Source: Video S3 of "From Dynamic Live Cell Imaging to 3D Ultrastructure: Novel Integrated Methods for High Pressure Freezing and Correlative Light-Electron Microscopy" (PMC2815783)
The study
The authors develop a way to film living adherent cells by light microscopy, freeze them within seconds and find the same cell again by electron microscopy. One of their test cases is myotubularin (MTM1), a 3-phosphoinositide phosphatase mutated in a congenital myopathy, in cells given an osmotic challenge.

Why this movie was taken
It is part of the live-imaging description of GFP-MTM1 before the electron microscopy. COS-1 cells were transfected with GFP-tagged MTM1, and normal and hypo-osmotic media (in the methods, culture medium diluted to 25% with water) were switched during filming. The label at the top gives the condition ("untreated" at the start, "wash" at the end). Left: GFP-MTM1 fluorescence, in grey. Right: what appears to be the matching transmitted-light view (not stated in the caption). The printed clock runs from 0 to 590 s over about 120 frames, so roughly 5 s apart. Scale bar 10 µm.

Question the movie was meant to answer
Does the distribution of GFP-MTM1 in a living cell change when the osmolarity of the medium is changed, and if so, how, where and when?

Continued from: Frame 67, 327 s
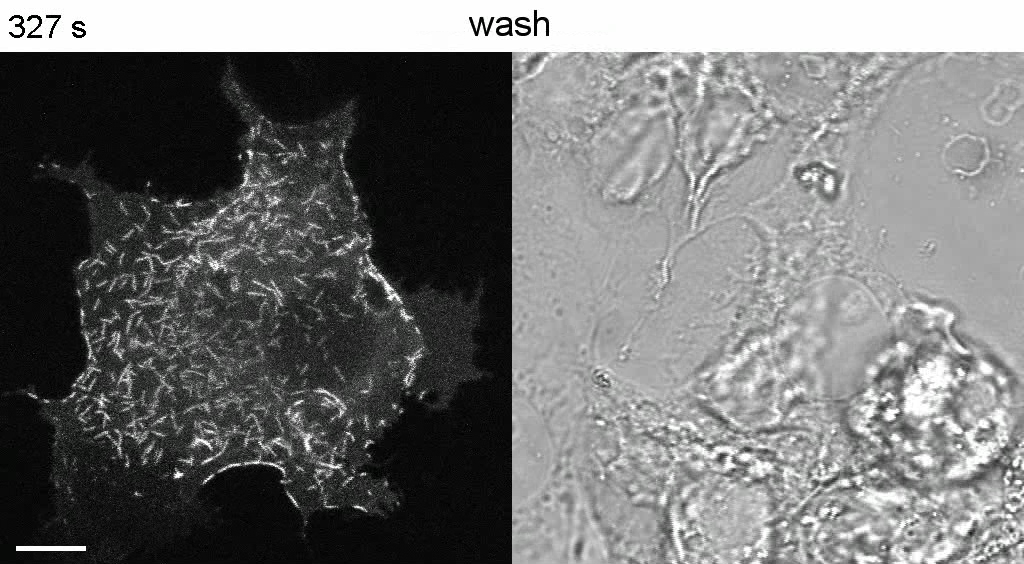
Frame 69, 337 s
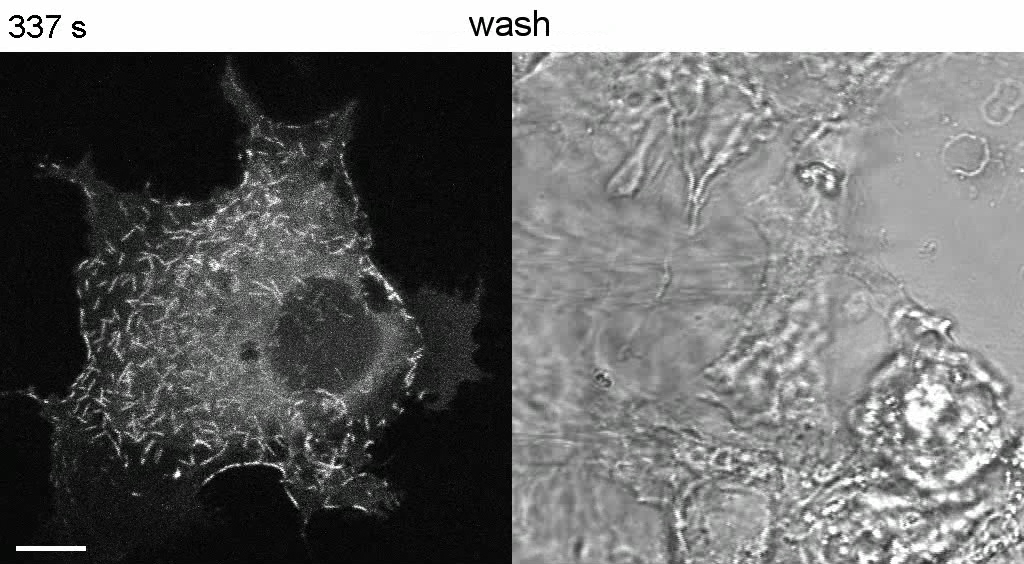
The cell is recovering its volume for the second time, but this time its nucleus starts to fill with GFP-MTM1. Over 10 s the cytosol around the nucleus brightens by about half, roughly 30 s after the wash, as in the first round. The nucleus re-emerges as a sharp disc but also brightens, by about 30%, and is nearly half as bright as the cytosol. At the matching point of the first recovery the nucleus was darkening, to about a quarter of the cytosol. Some GFP-MTM1 is therefore probably entering the nucleus, although rods lying over it add a little signal.

Rods over the central body and nucleus fade into the brighter background, while peripheral ones mostly hold position and length. Water loss concentrating free enzyme and a higher focal plane probably explain more of this than mass unbinding. The large loop is now only short, disordered strands.

The GFP-free pocket inside the rim sharpens to about 6 by 3 µm, and a round one nearly 3 µm wide appears on the opposite side of the nucleus. In other adherent cells, water leaving after swelling is trapped beneath the cell and pushes the ventral membrane inward into such dilations (PMC4490354), a likely origin here. The transmitted view is streaked, probably by flowing medium.

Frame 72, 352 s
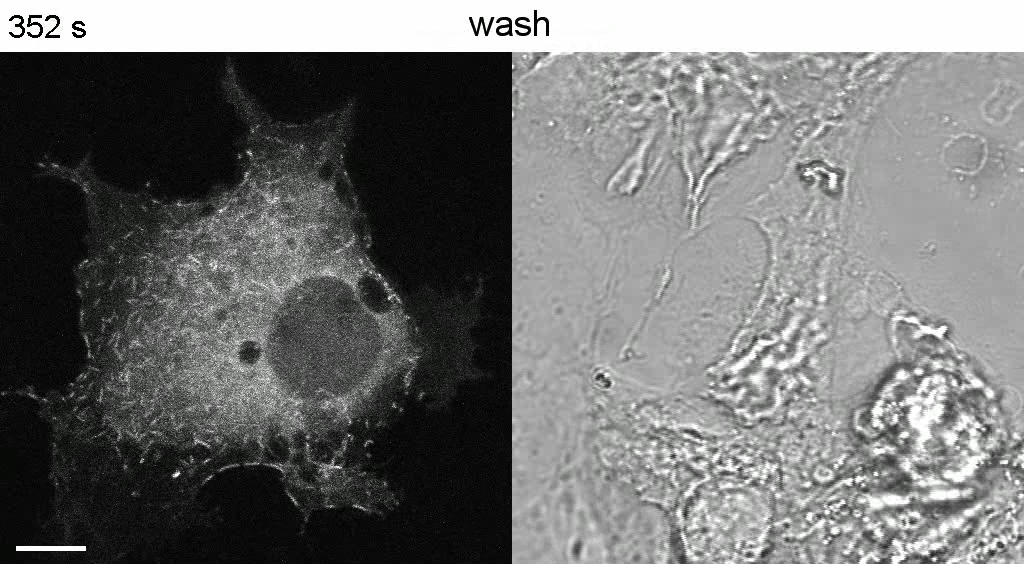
The cell is losing its rods about 50 s after the wash, and its nucleus keeps filling with GFP-MTM1. Nuclear signal rises by more than half over 15 s, faster than the cytosol, and does so across the whole nuclear section while its border stays sharp. Focus in the transmitted view is nearly constant from 342 s, so overlying cytosol is a poor explanation. The nuclear section also widens, from about 16 to 17-18 µm, as the cell itself recovers. Entry of a 97-kDa fusion this quickly suggests that swelling or abrupt shrinkage has made the nuclear envelope leaky; in other cells, envelope rupture mixes nuclear and cytoplasmic contents (PMC7529418). No rupture site is visible here.

Rods over the nucleus and central body fade first. Those in the outer cell body then become shorter and thinner where they lie, most clearly between 342 and 347 s. Because focus is steady, enzyme unbinding or flattening infoldings probably contributes.

GFP-free pockets become more prominent. The one inside the rim widens slightly but stays elongated, the one across the nucleus reaches about 3 µm, and others sharpen along the upper margin. Their growth favours fluid-filled dilations over simple unmasking. They lack the strong, continuous MTM1 coat of the earlier rings, so such a pocket alone does not recruit the enzyme strongly.

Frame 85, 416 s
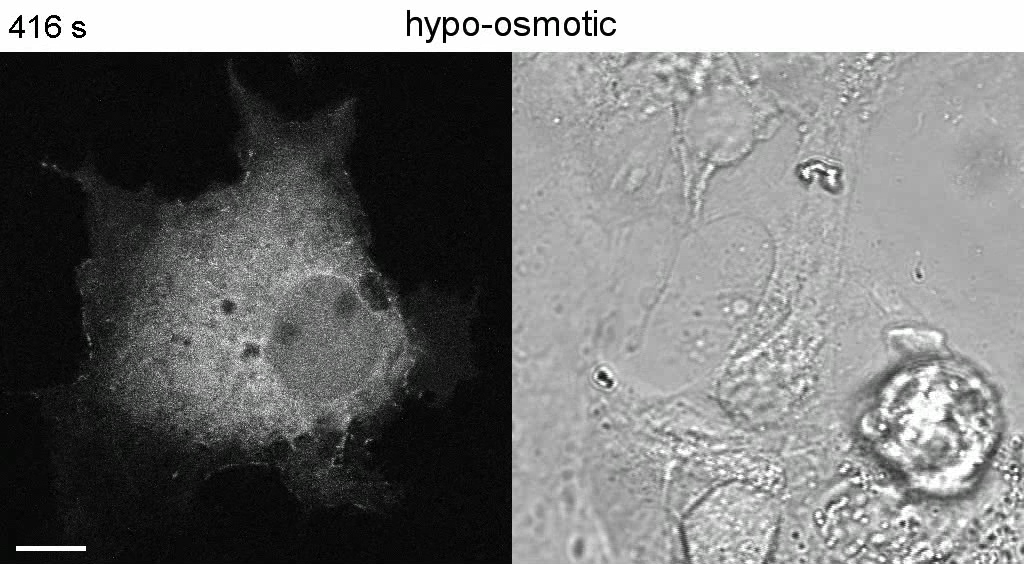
The cell finishes its second recovery with GFP-MTM1 inside its nucleus, and a third challenge then starts collapsing the pockets left by shrinkage. Nuclear signal climbs from just over half to nearly four-fifths of the cytosolic level, following a slowing curve with a time constant of about 30 s and levelling off by about 397 s. The cytosol is nearly steady for much of this time, and the nuclear border stays sharp. Two dark areas emerge inside as the nucleoplasm fills; they are probably nucleoli, which exclude the fusion. The nuclear section is also wider than in the first recovery, about 18 rather than 15 µm. Passive entry through a damaged envelope fits best, because signal approaches but does not exceed the cytosol; cleaved GFP could add to it.

The rods fade in place, mostly by 371 s, leaving traces at the lower and outer margins. The medium switches by 401 s, and by 416 s the round pocket beside the nucleus has shrunk from about 3 µm to an irregular remnant, while the one inside the rim narrows. Wrinkled neighbours also smooth out, indicating swelling. A sealed vacuole should gain water as the cytosol dilutes, so collapse favours dilations open to the outside, which in other cells collapse at once when hypo-osmotic medium returns (PMC4490354). No new rings or rods have appeared.

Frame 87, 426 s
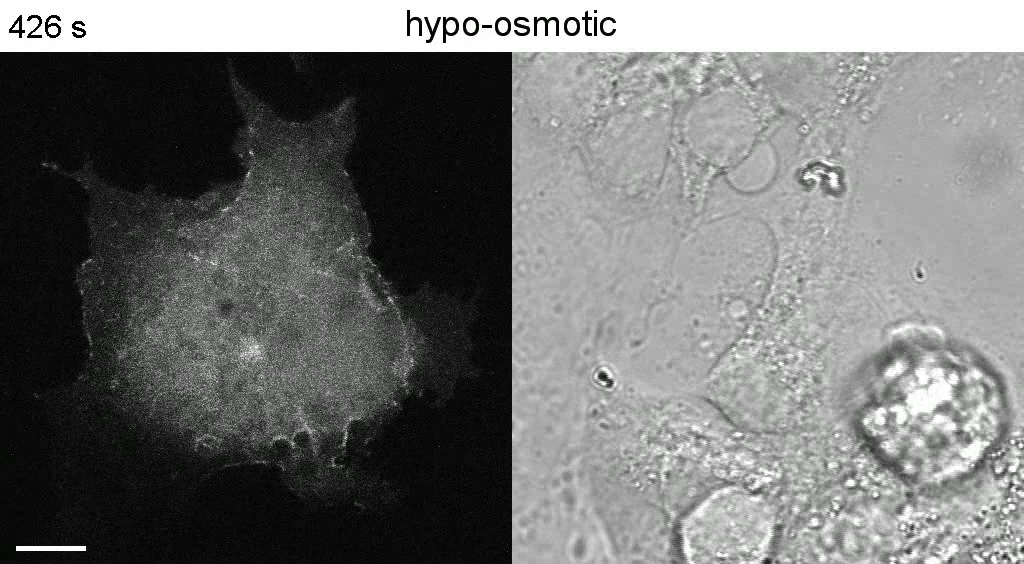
The cell has entered its third recruitment phase, about 25 s after the switch, and GFP-MTM1 now marks membrane where a shrinkage pocket has collapsed. The remnant beside the nucleus gives way by 421 s to a patch about 3-4 µm wide, which is brighter than the surrounding cytosol was before the switch and stays bright as the cytosol dims. Cytosol refilling the space could only match its surroundings, so enzyme is probably binding crumpled pocket membrane. The pocket inside the rim narrows to a slit with bright edges, so pocket membrane that lacked a strong coat during recovery may gain enzyme as swelling resumes.

Lines strengthen across the upper cell body and along the rim, while a small ring and bright-walled cups about 2-3 µm wide appear at the lower margin. Widespread rods are still absent, as at this stage before.

The cytosol loses about a quarter of its signal but the nucleus hardly any, so the two become almost equally bright. The GFP-MTM1 that entered the nucleus therefore seems to stay there while the cytosolic pool is diluted and drawn onto membrane. A neighbour pushes out a smooth bleb about 8 µm wide by 426 s, supporting swelling, though the focal shift also helps blur the nucleus and the remaining pocket.

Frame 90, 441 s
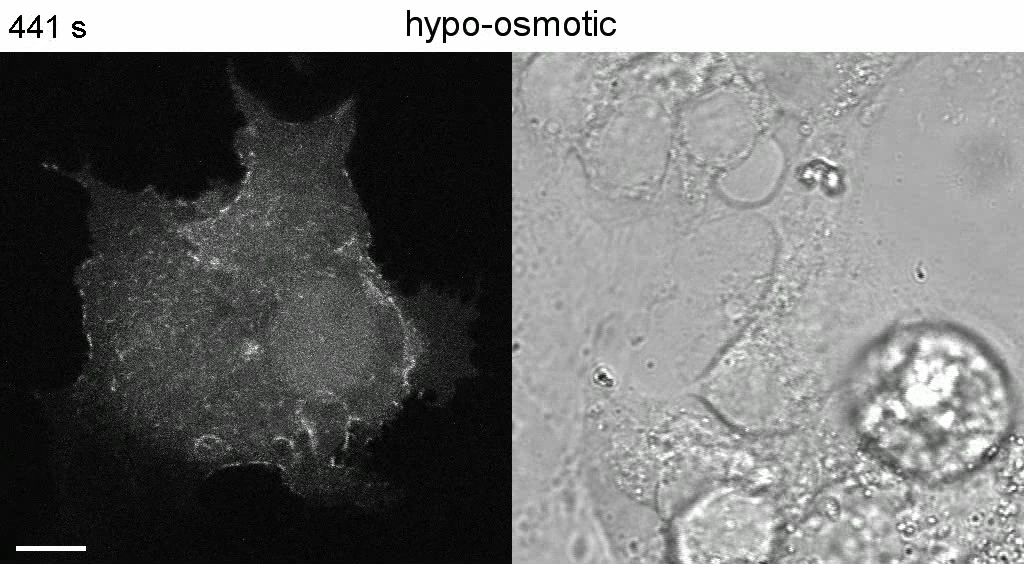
The cell is entering the rod phase for the third time, with GFP-MTM1 moving from the thinning cytosol onto many small membrane sites. Fine specks and short rods, about 1 µm long, emerge across the cell body by 436 s and sharpen by 441 s. The first specks come about 35 s after the switch, the same lag as in both earlier rounds, so the response still looks repeatable.

The small ring widens from about 3 to 4 µm. Below the nucleus, a faint arch joins two bright lines by 436 s, outlining a dim dome about 7 µm wide where the large loop formed earlier. That recurrence suggests a structurally predisposed patch of surface membrane. The collapsed-pocket patch keeps its contrast but becomes granular, favouring enzyme held on crumpled membrane.

The nucleus is now about a third brighter than the cytosol beside it, whereas it never exceeded the cytosol in the first two challenges. No import burst is needed: nuclear signal falls only slightly while the cytosol dims by about a third. The likely reason is that GFP-MTM1 that entered during the last recovery is held in the nucleus, where it cannot join the surface membrane sites. Overlying cytosol, itself dimmer than the nuclear disc, cannot easily explain this.

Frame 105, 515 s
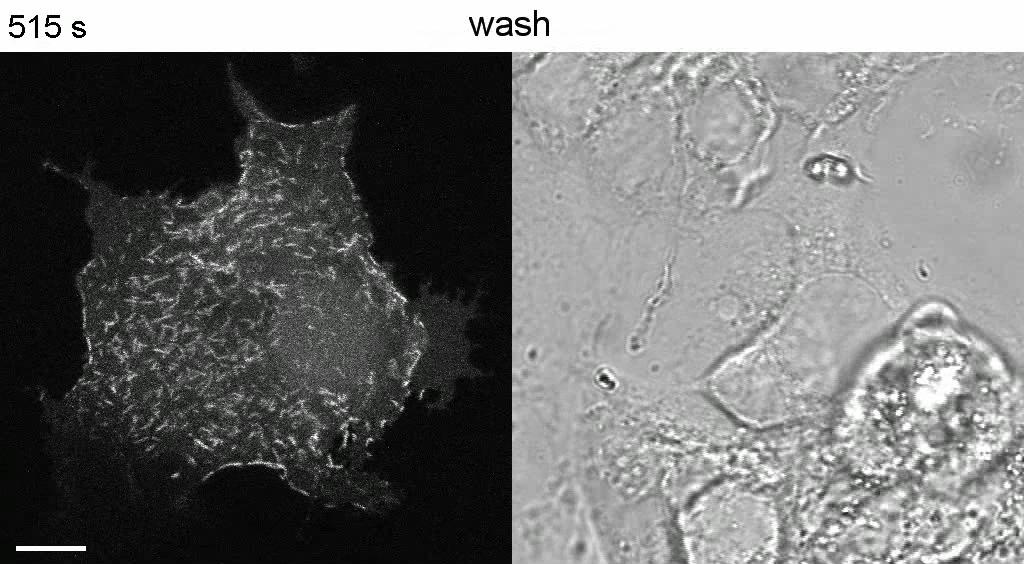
The cell completes its third build-up of MTM1 rods under sustained swelling, and its rods outlast the first sign of water loss. The specks become distinct rods by 456-466 s, then lengthen and brighten to about 2-3 µm by 490 s as the cytosol between them dims. This again fits existing enzyme loading onto narrow, anchored membrane. At their peak, bright rods cover only about 60% of the area they did in the second round. A smaller cytosolic pool could explain part of this, because some GFP-MTM1 is now nuclear, although weaker signal overall also lowers the count.

The small ring and dim dome lose their outlines by about 475 s, before the wash label appears by 500 s, so loop loss again does not require water efflux. The pocket-derived patch instead persists, condensing into a compact, rod-like cluster two to three times as bright as its surroundings.

The rounded neighbour swells and blebs until about 505 s, but by 515 s it has shrunk and other cells have wrinkled, indicating abrupt efflux. The rods remain prominent.

The nucleus stays about one and a half times as bright as the cytosol for much of the challenge and nearly rod-free. A freely leaky envelope should have let the two levels converge, so the envelope has probably resealed, or nuclear contents hold the fusion.

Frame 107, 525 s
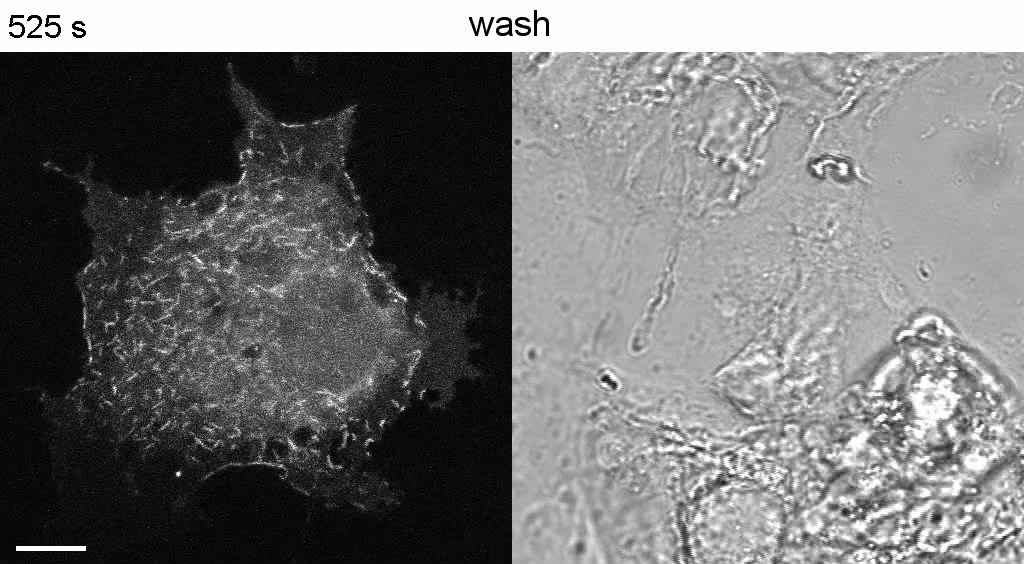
The cell is recovering its volume for the third time, and fluid-filled pockets now open while many MTM1 rods persist. About 20-25 s after the wash, cytosolic GFP-MTM1 brightens around the nucleus, mostly between 520 and 525 s. Rods over the central body sink into it, while those in the outer cell body largely hold their positions. Water loss concentrating free enzyme, and a shift in focal plane, probably explain more of this than mass unbinding.

GFP-free pockets about 2-4 µm wide emerge inside the rim, at the upper and lower margins and beside the nucleus. The one beside the nucleus reopens where the earlier pocket lay, and in the place of the bright cluster left when that pocket collapsed. This suggests that MTM1-bearing, crumpled membrane there dilates again, losing most of its signal as it does. Several other pockets have short bright edges or adjoin rods, though chance overlap is possible. Shrinking neighbours wrinkle further, so water leaving the cells and surplus membrane probably both feed the dilations.

The nucleus is no longer brighter than its surroundings because the cytosol rises by about half and catches up; the nuclear signal itself also rises, by about a tenth. This fits an enclosed nuclear pool being concentrated by water loss rather than emptying.

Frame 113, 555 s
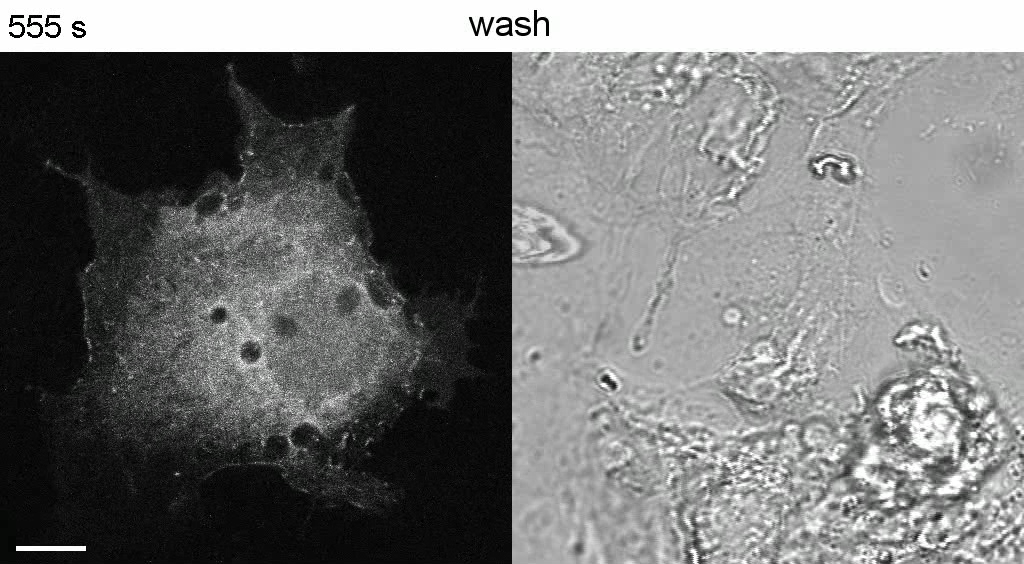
The cell has largely dismantled its third set of MTM1 rods, and the shrinkage pockets have stabilised as the enzyme returns to a mainly diffuse pattern. Rods fade in place, first sinking into the central cytosol by 535 s and then thinning across the outer body, mostly by 545 s. Traces remain along the lower margin and beside the nucleus. Half the rod signal is gone about 30 s after the wash, compared with 40-50 s in earlier rounds. Release or flattening of the infoldings may be quicker, or the smaller rods may simply vanish sooner; focus is steady after 525 s, so it explains little of this fading.

Pockets beside the nucleus round up to about 2-3 µm and change little after 540-545 s, as the rounded neighbour continues to shrink. Their edges are only slightly brighter than the cytosol, far weaker than the earlier rings, so membrane remains stored there after most enzyme has left the rods.

The nucleus ends at about nine-tenths of the cytosolic level, far from its exclusion before the second recovery. The two dark spots reappear inside it at the same places, at about half the nucleoplasmic signal. They are probably nucleoli, so the surrounding signal is probably nucleoplasmic GFP-MTM1 or a GFP fragment.

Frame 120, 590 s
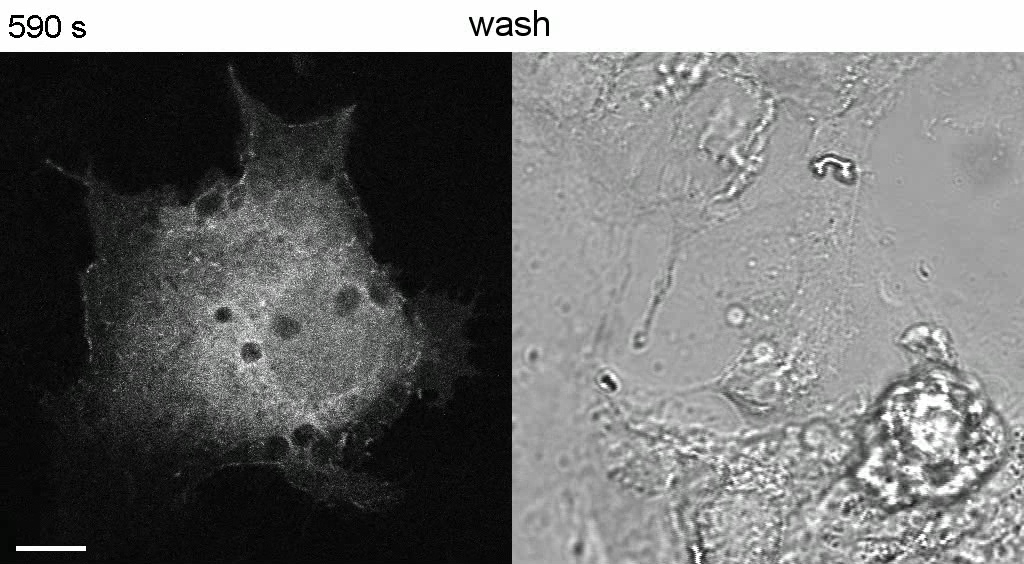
The cell has settled into its third recovery, holding GFP-MTM1 mainly in a diffuse pool with no new rods or rings. Only dots along the rim and short lines in the upper body and at the lower margin keep some enzyme on membrane. Three rounds of gain and loss within minutes therefore support reversible redistribution of existing enzyme, although focus shifts prevent measuring how much binds.

The two pockets beside the nucleus hold their size and align with small round bodies in transmitted light, supporting fluid-filled dilations. Pockets near the margins soften slightly and the one inside the rim shortens, so the cell may be slowly reabsorbing stored membrane there.

One change has not reversed. The nucleus stays at about nine-tenths of the cytosolic signal, compared with one-fifth at the start, and is not clearing. The two spots within it stay put at about half the nucleoplasmic level and have no clear transmitted-light counterpart, as expected of nucleoli. The fusion that entered after the second challenge therefore remains, and the cell has not restored its original nuclear exclusion. The movie cannot show which lipid recruits MTM1, or whether the rods are infoldings or tubules; electron microscopy could address their structure.

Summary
MTM1 is a 3-phosphoinositide phosphatase that acts where it meets membrane. In this COS-1 cell it rests mainly in the cytosol (0 s) and moves onto membranes when dilute medium draws water in. The cell went through three hypo-osmotic rounds, with the medium switched by 19, 203 and 401 s and washed by 89, 302 and 500 s. Each time, GFP-MTM1 first marked the rim, surface patches and a few rings or loops within about 15-25 s. About 35 s after the switch it appeared as specks and short rods, which lengthened to 2-3 µm as the cytosol dimmed. After each wash, cytosolic signal returned before the rods faded in place (mostly by 158, 371 and 545 s). Shrinkage opened GFP-free pockets, prominent after the second and third washes. The speed and repetition point to existing enzyme cycling between cytosol and membrane, probably surface infoldings or anchored tubules. One change did not reverse: during the second recovery, from about 330 to 400 s, the nucleus filled with GFP signal, from about a fifth of the cytosolic level at rest to nearly four-fifths, and it stayed filled.

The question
Yes: GFP-MTM1 changes distribution reversibly with osmolarity. It is diffuse at 0 s, on the rim, rods and loops at 272 s, still on rods soon after washing at 118 s, and mainly diffuse again at 590 s, though now in the nucleus as well. The 426 s frame catches early recruitment, before widespread rods. The movie answers whether and when clearly, for one overexpressing cell; companion movies show rods lengthening in dilute medium in two more cells. It answers where and how only partly. Focus shifts and dilution affect cytosolic brightness, so the bound fraction cannot be measured. The movie does not identify the membrane or the lipid, and without a soluble-GFP or membrane-marker control, folding may contribute to the bright lines.

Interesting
1. The nucleus excludes GFP at 0 s but fills over about a minute after the second wash, with dark, nucleolus-like spots appearing inside. In the third challenge it is about 1.5 times as bright as the cytosol (471-505 s), which neither earlier rounds nor two companion cells show. Swelling or abrupt shrinkage probably breached the nuclear envelope, which may then have resealed with fusion inside. Confident of the entry, unsure of the cause or whether a fragment contributes. Test: a nuclear-envelope marker and an inert large tracer in z-stacks, and blotting for cleaved GFP.

2. Pockets carry little MTM1 after washing, yet one collapsing at 416-426 s leaves a patch brighter than the cytosol had been. The patch persists through the challenge, and a pocket reopens at the same site by 525 s. Swelling or crumpling, rather than stored membrane alone, may trigger binding. Moderately sure of the sequence, tentative on the trigger. Test: film a plasma-membrane marker, phosphoinositide probes and lipid-binding-deficient MTM1 in three dimensions.

3. Loops and the small ring recur near the same lower-margin sites in successive rounds (compare 49-64, 272 and 426-441 s). Local adhesion or cortex may predispose that membrane to open. Moderately sure of the recurrence, unsure of the cause. Test: image adhesion and actin markers, with an impermeant dye to show whether loops connect to the outside.

